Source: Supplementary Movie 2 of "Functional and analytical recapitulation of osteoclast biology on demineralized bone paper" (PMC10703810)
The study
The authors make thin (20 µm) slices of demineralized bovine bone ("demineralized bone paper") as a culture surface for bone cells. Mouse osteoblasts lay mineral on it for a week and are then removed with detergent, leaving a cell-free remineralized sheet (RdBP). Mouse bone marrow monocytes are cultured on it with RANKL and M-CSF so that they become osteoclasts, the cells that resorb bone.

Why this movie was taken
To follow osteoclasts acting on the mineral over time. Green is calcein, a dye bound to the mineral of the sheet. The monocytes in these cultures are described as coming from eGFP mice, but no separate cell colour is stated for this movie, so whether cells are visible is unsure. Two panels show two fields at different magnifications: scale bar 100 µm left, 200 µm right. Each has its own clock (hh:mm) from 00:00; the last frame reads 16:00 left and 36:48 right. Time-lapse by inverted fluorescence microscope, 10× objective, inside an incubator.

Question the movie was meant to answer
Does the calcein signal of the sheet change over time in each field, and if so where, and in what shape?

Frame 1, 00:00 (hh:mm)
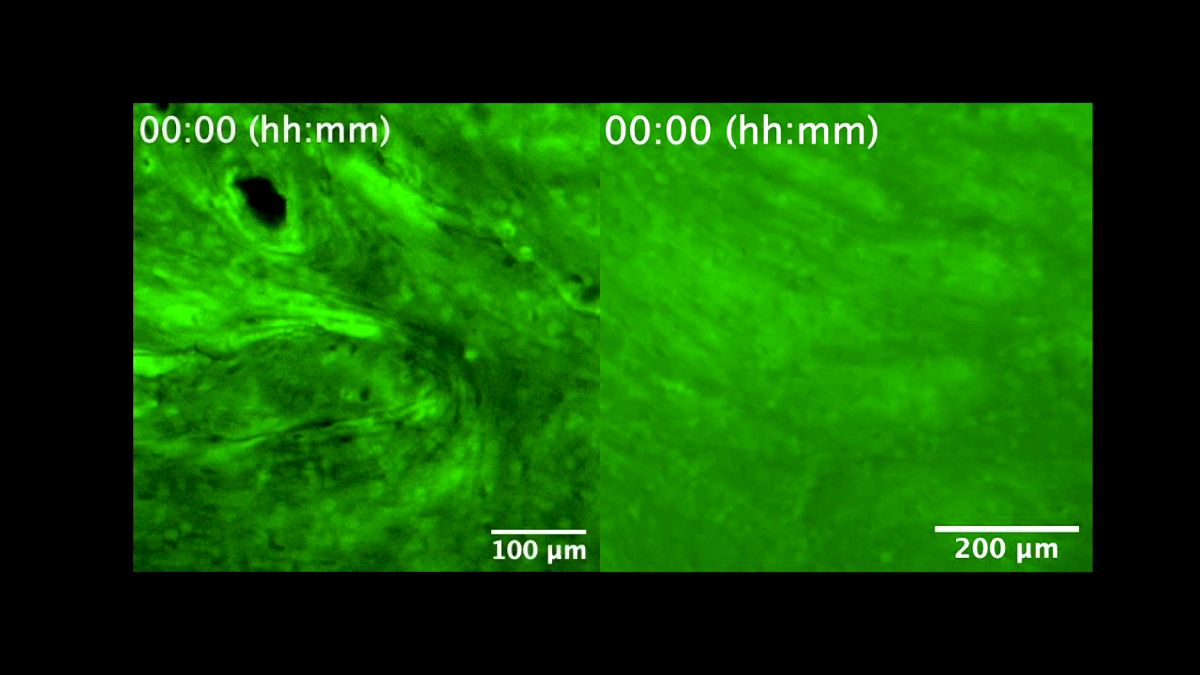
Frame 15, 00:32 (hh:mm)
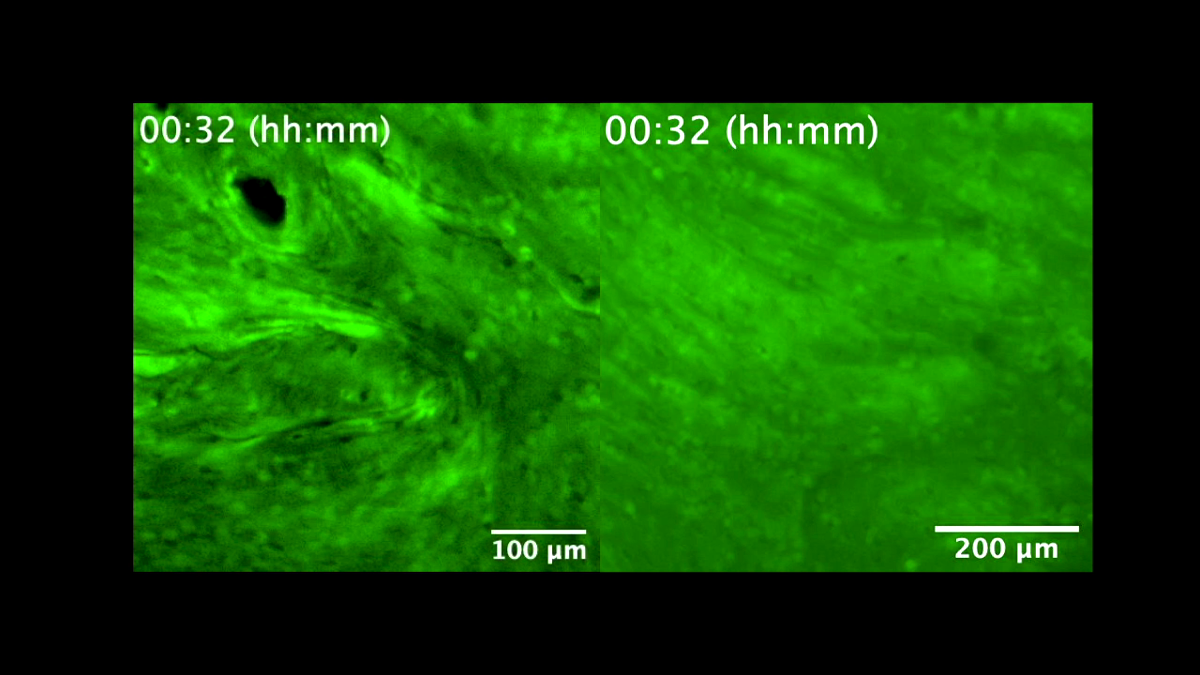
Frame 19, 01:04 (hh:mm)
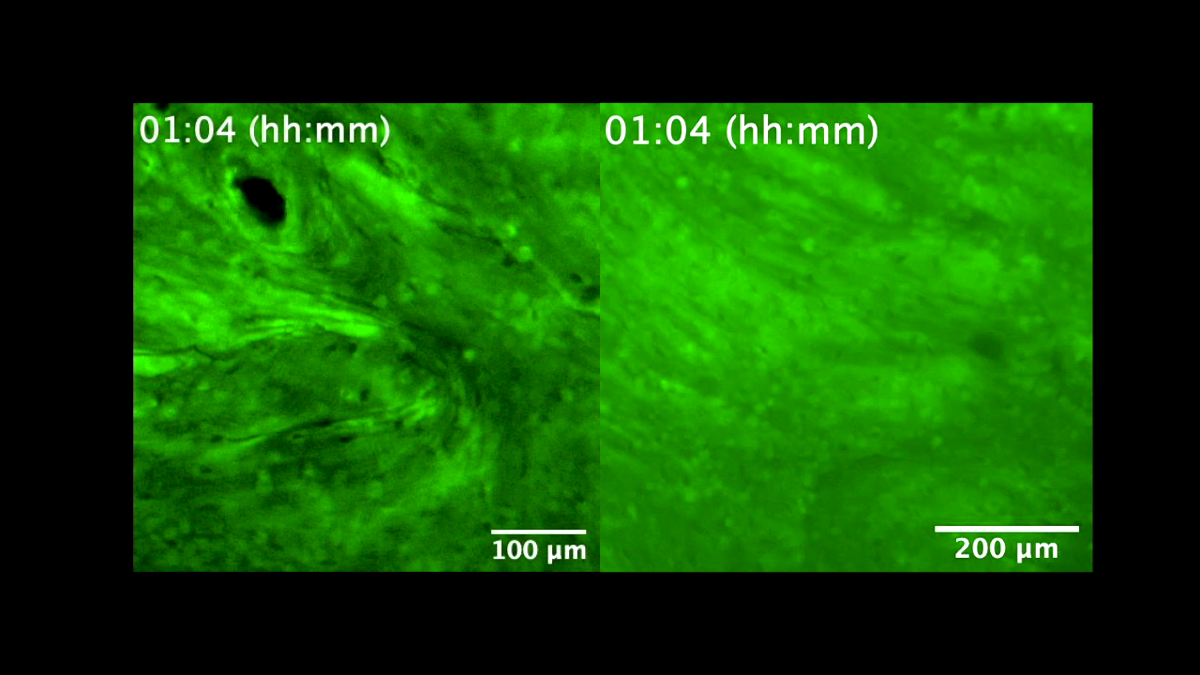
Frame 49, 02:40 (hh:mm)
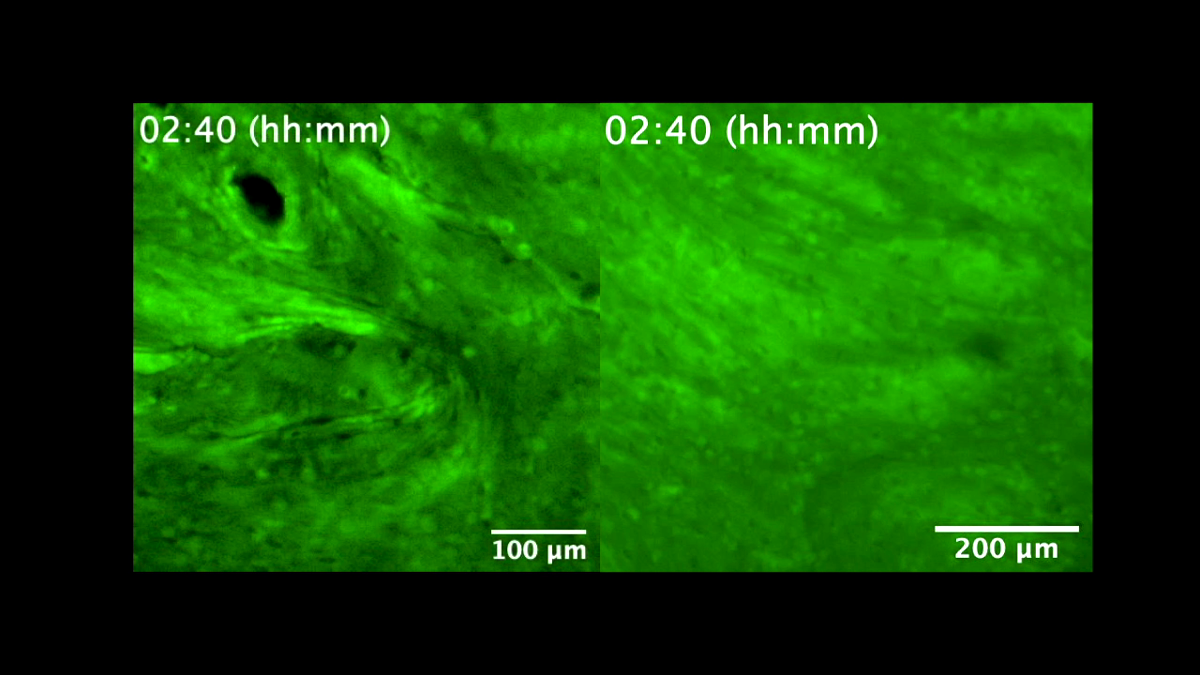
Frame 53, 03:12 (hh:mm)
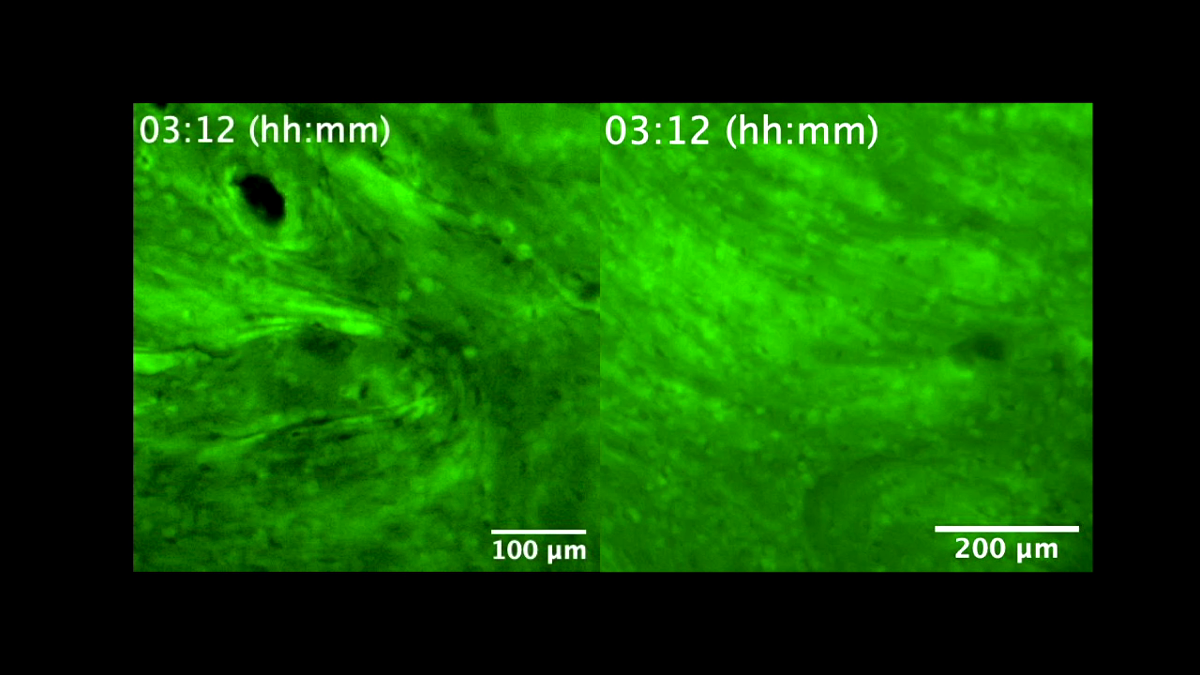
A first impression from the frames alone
The track's straight stretch follows a pre-existing dim band that appears to cut across the local grain. Seen: before any clear loss, a straight band is about 10% dimmer than its surroundings. From about 06:24 the calcein loss develops inside this band and reaches its end near 12:48. In the close-ups the band's end lies at an angle to the oblique streaks around it, so the straight run does not obviously follow the visible grain. From other work, trenches on similar sheets tend to follow collagen fibres (PMC11235081). Inference: the guide here may be thin mineral, a groove, a sectioning mark or an older shallow resorption track that osteoclasts re-enter, rather than fibre direction. If it is an old track, the movie would show re-use of a resorbed path.

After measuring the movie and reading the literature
Osteoclast trench straddles a pre-existing dim stripe
In the one trench filmed, a faint stripe was there before the osteoclast arrived and the trench ran parallel to it, but more than half of the new mineral loss in the stretch beside the stripe fell outside it, so the movie does not show a cell following or re-using an old path.

A mature osteoclast can dig a trench by moving across bone while it dissolves mineral. In the wider field one trench starts as a pit at the right and advances left for about 13 hours, then widens and turns down-left. The first reader proposed that its straight part lay inside an already dim stripe, that the stripe crossed the grain, and that it might be an old track re-entered.

What decides this comes first. Collagen, height and mineral thickness were not imaged in this field, so no cause can be tested. There is one trench. The grain test I could run was split.

The stripe is real: present in the first image, about 28 µm wide, roughly 10-15% dimmer than its flanks, and fixed in the sheet to within a pixel. The trench is parallel to it. But the trench is not inside it. Compared with each site's own earlier brightness, about half of the loss falls inside a hand-drawn stripe and 41-43% inside one outlined from the data. The loss overruns the lower edge in 10 of 10 columns and leaves the upper part of the stripe in 6 of 10. In places it does cover the whole stripe. The resorbed strip was not significantly dim beforehand (p=0.29).

The grain claim is half right. Three of six windows beside the trench lie within 16° of it, including both below the stripe; three do not, and several have weak orientation. After the bend the trench crosses the grain to its left at about 81°. This counts against my own favoured reading, that the trench ran along lamellae, as the same laboratory reports for collagen fibres (PMC11235081). I hold it at about 40%, with chance and guidance by the stripe's edge at about 25% each.

Re-use of an old track is unlikely but not excluded. Resorption still removed about a further fifth of the signal within the stripe, so mineral remained. Resorbed areas regain contrast by only a few hundredths in a day. Elsewhere nothing favours dim ground: the one merged event in the left field lay on brighter ground, and two other movies show no preference for dim sites, in a test biased towards bright ones.

The source paper names this movie as its trench example; the passages and figures examined do not mention the stripe. Collagen and height images taken before seeding, over many trenches, would decide it.

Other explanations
1. Chance alignment. FOR: one trench; resorbed strip not significantly dim beforehand (p=0.29); later part crosses the grain. AGAINST: close parallelism over about 90 px. About 0.25.

2. The stripe or its edge physically guided the cell (groove, sectioning mark, step in mineral). FOR: parallel axes; loss straddles one edge in 10 of 10 columns; widening and turning near the stripe's end. AGAINST guidance by dimness: more than half of loss outside the data-drawn stripe; left-field resorption lay on brighter ground (one merged event, p_dimmer 0.96); Movies 3 and 8 (weak). About 0.25.

3. Old, faded resorption track re-entered. FOR: other fields show resorbed patches at their own time zero; resorbed contrast does recover slowly (0.73-0.75 to 0.79 over about 25 h); the stripe has a trench-like width and end. AGAINST: recovery is too slow to reach the stripe's contrast within the movie; mineral was still there to remove; upper part untouched in 6 of 10 columns. Not excluded. About 0.06.

4. Canal under the stripe: not tested; vascular regions on similar sheets mineralize more, which argues against. About 0.04.

5. Focus, drift or display artefact for the stripe: rejected.

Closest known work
PMC11235081 (opened, passages) is nearest: same lab and material, trench-type resorption described as linear loss along collagen fibres; 80% trench-type on vertical and 35% on transverse sheets. Same: a trench parallel to sheet structure. Differs: no pre-existing dim stripe or per-trench path analysis in the passages read.

PMC5482982 (opened, passages): about 80% of trenches start as a pit and extend in one direction. Same: pit-then-trench. Differs: bone slices; no stripe guidance in the passages read.

PMC7460581, PMC4665108, PMC8042231, PMC6154041 (search openings only): pit and trench modes.

Left as new: only the single case of a trench straddling a dim stripe's edge, cause unknown.

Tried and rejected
The first loss mask, referenced to the soft first frame, missed much of the straight stretch and was replaced. An automatic ridge fit gave a band angle of -10°; it jumped between two offset dim strips, so the hand-drawn angle was used. Because that box is hand-drawn, the overlap was repeated with a data-drawn band, which gave a lower overlap (41-43%). The narrow strip near x=300, where the data-drawn band and loss do not overlap, was kept in. Ratio loss could miss loss in dim ground, so absolute loss was also checked; it peaks at y=188-195 in 9 of 10 columns, at or below the data-drawn band's lower edge, but absolute loss favours bright ground. A fall in leftward speed after the band was not used, since the trench turns there. Left-field test: one merged resorbed event only.

